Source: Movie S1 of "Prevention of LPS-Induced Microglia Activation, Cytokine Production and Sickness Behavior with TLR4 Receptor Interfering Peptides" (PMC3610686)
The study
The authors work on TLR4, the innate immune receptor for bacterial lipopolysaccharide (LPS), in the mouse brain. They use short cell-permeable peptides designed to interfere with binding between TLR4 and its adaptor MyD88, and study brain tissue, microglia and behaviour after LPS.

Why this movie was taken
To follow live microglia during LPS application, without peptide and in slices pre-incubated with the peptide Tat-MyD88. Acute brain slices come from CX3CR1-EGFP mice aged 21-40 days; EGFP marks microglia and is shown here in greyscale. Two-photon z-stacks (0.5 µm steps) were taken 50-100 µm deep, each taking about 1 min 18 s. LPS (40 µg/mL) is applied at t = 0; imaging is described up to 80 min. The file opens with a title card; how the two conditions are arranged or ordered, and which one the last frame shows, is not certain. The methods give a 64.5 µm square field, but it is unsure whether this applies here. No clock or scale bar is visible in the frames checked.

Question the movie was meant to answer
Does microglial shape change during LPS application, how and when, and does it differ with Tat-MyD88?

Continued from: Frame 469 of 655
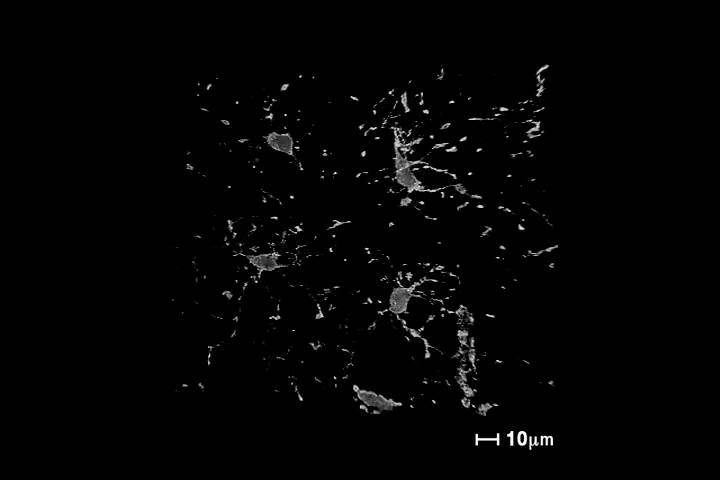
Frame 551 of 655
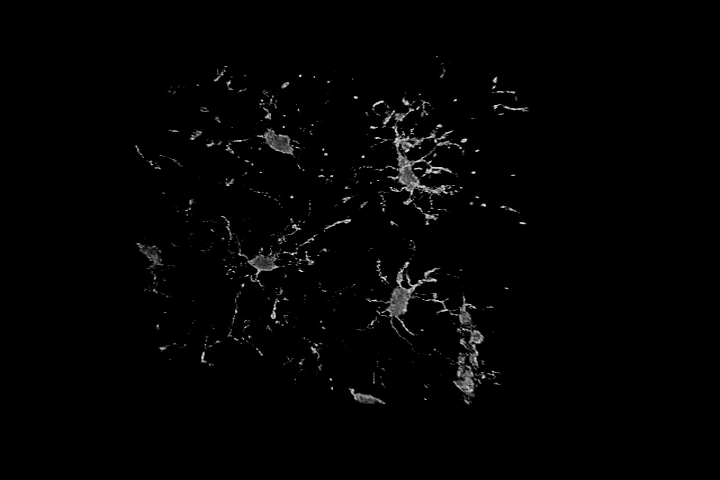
The microglia in the peptide slice keep remodelling without the net pruning seen with LPS alone. In the three best-branched cells, growth and withdrawal each commonly change several percent of the arbor between images, as in surveillance, and neither wins. The upper right cell even gains branch length. It extends processes below its soma, and one side branch swells into a bulb at its tip that later gives way to finer twigs, probably as local actin reorganises. The left cell keeps its long branches. The lower right cell loses its thick, forked lower process but keeps a radial crown, and it already reaches toward the neighbouring column: a short side branch ends at it, and very thin threads from below and above the soma cross to it in some images. Somata do not clearly enlarge.

The upper left cell now shows a fragmentary forked process, so I probably overread its stubs as activation; its branches may have been faint or partly outside the imaged depth. Fragments lost at the far right, with a new soma entering at the left, suggest drift.

The LPS-only cells had pruned strongly and stopped moving after the same number of movie frames, so this fits reduced MyD88 signalling, if exposure times match. Few cells and no control peptide still limit that conclusion.

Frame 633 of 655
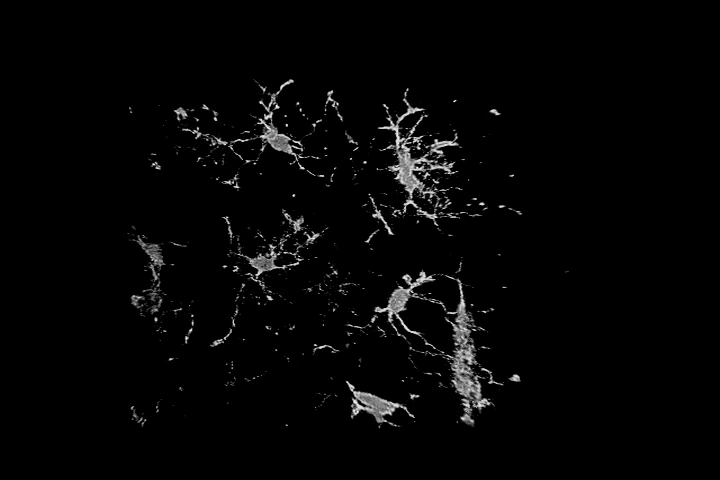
The microglia in the peptide slice stay ramified and motile, redistributing branches rather than losing them overall. The lower right cell shows this best. Its upper crown shortens into bulb-tipped stubs, while its lower processes become continuous and thick until two run about 35 µm to the neighbouring column and another arches to the column's top. Faint threads crossed along much the same paths earlier, so these are probably existing contacts filling with cytoplasm more than new outgrowth. If the column lies along a capillary, vessel-derived purines could hold them there, but this is a guess.

The upper right cell reshapes its top crown yet keeps a dense arbor and extends lower branches. The left cell draws in its longest upper branch but retains its lower one. The upper left cell builds a wide arbor over many images. Its soma brightens almost twofold at the same time, and the other somata brighten too, so part of this gain is probably better visibility through depth, focus or display. The lowest cell now shows several processes, so I was wrong to suspect activation from its apparent lack of branches.

The LPS-only cells dimmed while these brighten, which flatters the comparison. Continued movement beyond the frame count of the whole LPS-only sequence is therefore the stronger evidence for a weaker response, provided the frame intervals match.

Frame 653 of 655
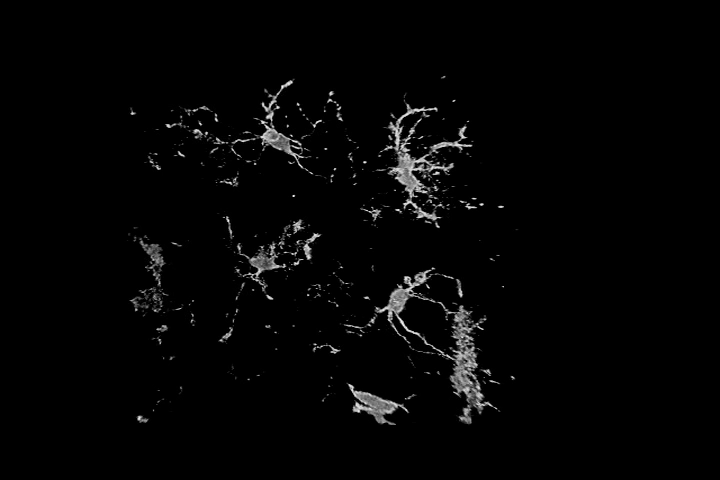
The microglia in the peptide slice end the sequence branched and still moving, with a small late loss of fine twigs. The upper right cell shows the exchange most clearly: its lateral branch lengthens by several micrometres and forks at the tip, while finer twigs below it thin out. A separate oblique process between cells collapses into a small spiky tuft, showing that withdrawal is still possible here. The left cell's long lower process draws in slightly, and the upper left cell keeps its main arms.

The lower right cell holds its long lower processes. Its arching branch first thickens against the column, then a gap opens between them, so that contact is not fixed. Its crown bulbs now resolve as two hollow rings, perhaps phagocytic cups or vacuoles. An LPS-only cell had a similar ring, so such structures do not distinguish the conditions.

Somata do not enlarge and end as bright as they began this interval, so bleaching is an unlikely reason for the lost twigs; focus drift, scan noise read as twigs, or weak delayed pruning remain possible. Overall, this fits reduced MyD88-dependent remodelling, but a few cells without an LPS-free or control-peptide slice cannot prove it.

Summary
Microglia survey brain tissue by extending and retracting actin-driven processes. EGFP fills these cells and reports their shape, not TLR4 signalling. In other work, LPS-bound TLR4 recruits MyD88, leading to NF-κB and MAP kinase activation.

With no clock, only frame numbers can be given; each distinct image is held for about eight frames, giving 15 images with LPS alone and 23 with peptide. Under LPS alone, the cells start mostly ramified (frame 223). One briefly sends a process toward a neighbour, while another draws a process of nearly 50 µm back to about half. By about frame 291 the upper cell has lost roughly half its nearby branch length and the central cell a third. A further sharp loss at frame 297 coincides with a jump of the field. From then to frame 343 the simplified, bulb-tipped arbors are almost motionless, without clear soma enlargement or amoeboid transformation.

In the peptide slice, ramified cells (frame 469) exchange branches throughout and largely keep their arbors. By frame 633 the lower right cell's crown has shortened while its processes to a neighbouring column have thickened. Some fine twigs are lost by frame 653. This fits weaker MyD88-dependent remodelling, though the movie does not show signalling itself.

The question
The movie answers this partly. Without peptide, microglia lose branches gradually from frame 223 to about 291, lose more at the jump, then nearly stop moving. With peptide, arbors persist and keep turning over from frame 469 to 653, a longer run of frames than the whole LPS-only sequence. The conditions therefore differ visibly in the expected direction, in motility as well as shape. Onset in minutes cannot be read, and equal intervals are assumed. EGFP dims late in the LPS-only slice and brightens in the peptide slice, which exaggerates the difference in fine branches; measuring branches relative to soma brightness still leaves it. The card says only "Peptide", so its identity as Tat-MyD88 is inferred. Few cells, drift, and no LPS-free or control-peptide slice leave both LPS causation and MyD88 specificity unproven. Acute slices alone can drive microglia toward a reactive shape (PMC11208608).

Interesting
First, the LPS-only arbors freeze after pruning: about 0-2% of each arbor changes per image, whereas the best-branched peptide-slice cells commonly change by several percent each way. I am confident of the stillness but not its cause, which could be LPS signalling, loss of the THIK-1 current that supports surveillance (PMC5783715), failing cells, or closer image spacing. Timed stacks with a viability dye, and ATP puffed onto the tissue at the end, would show whether the processes can still move.

Second, bulbs and hollow rings occur on or beside cells in both conditions, and one ring persists throughout the LPS-only sequence. They could be phagocytic cups, vacuoles or swollen tips left by retraction. I am confident they exist, but not what they are. Labelled debris, a lysosomal marker and an F-actin reporter would distinguish these.

Third, in the peptide slice, faint threads between one cell and an irregular bright column, visible by frame 519, become thick and continuous by frame 633, and one has separated by frame 653. This could be stabilised contact with a vessel and a perivascular macrophage. Contact is moderately likely, since a projection can overlay different depths; the column's identity is speculative. Dye-filled vessels, CD206 labelling and three-dimensional tracking would test it.

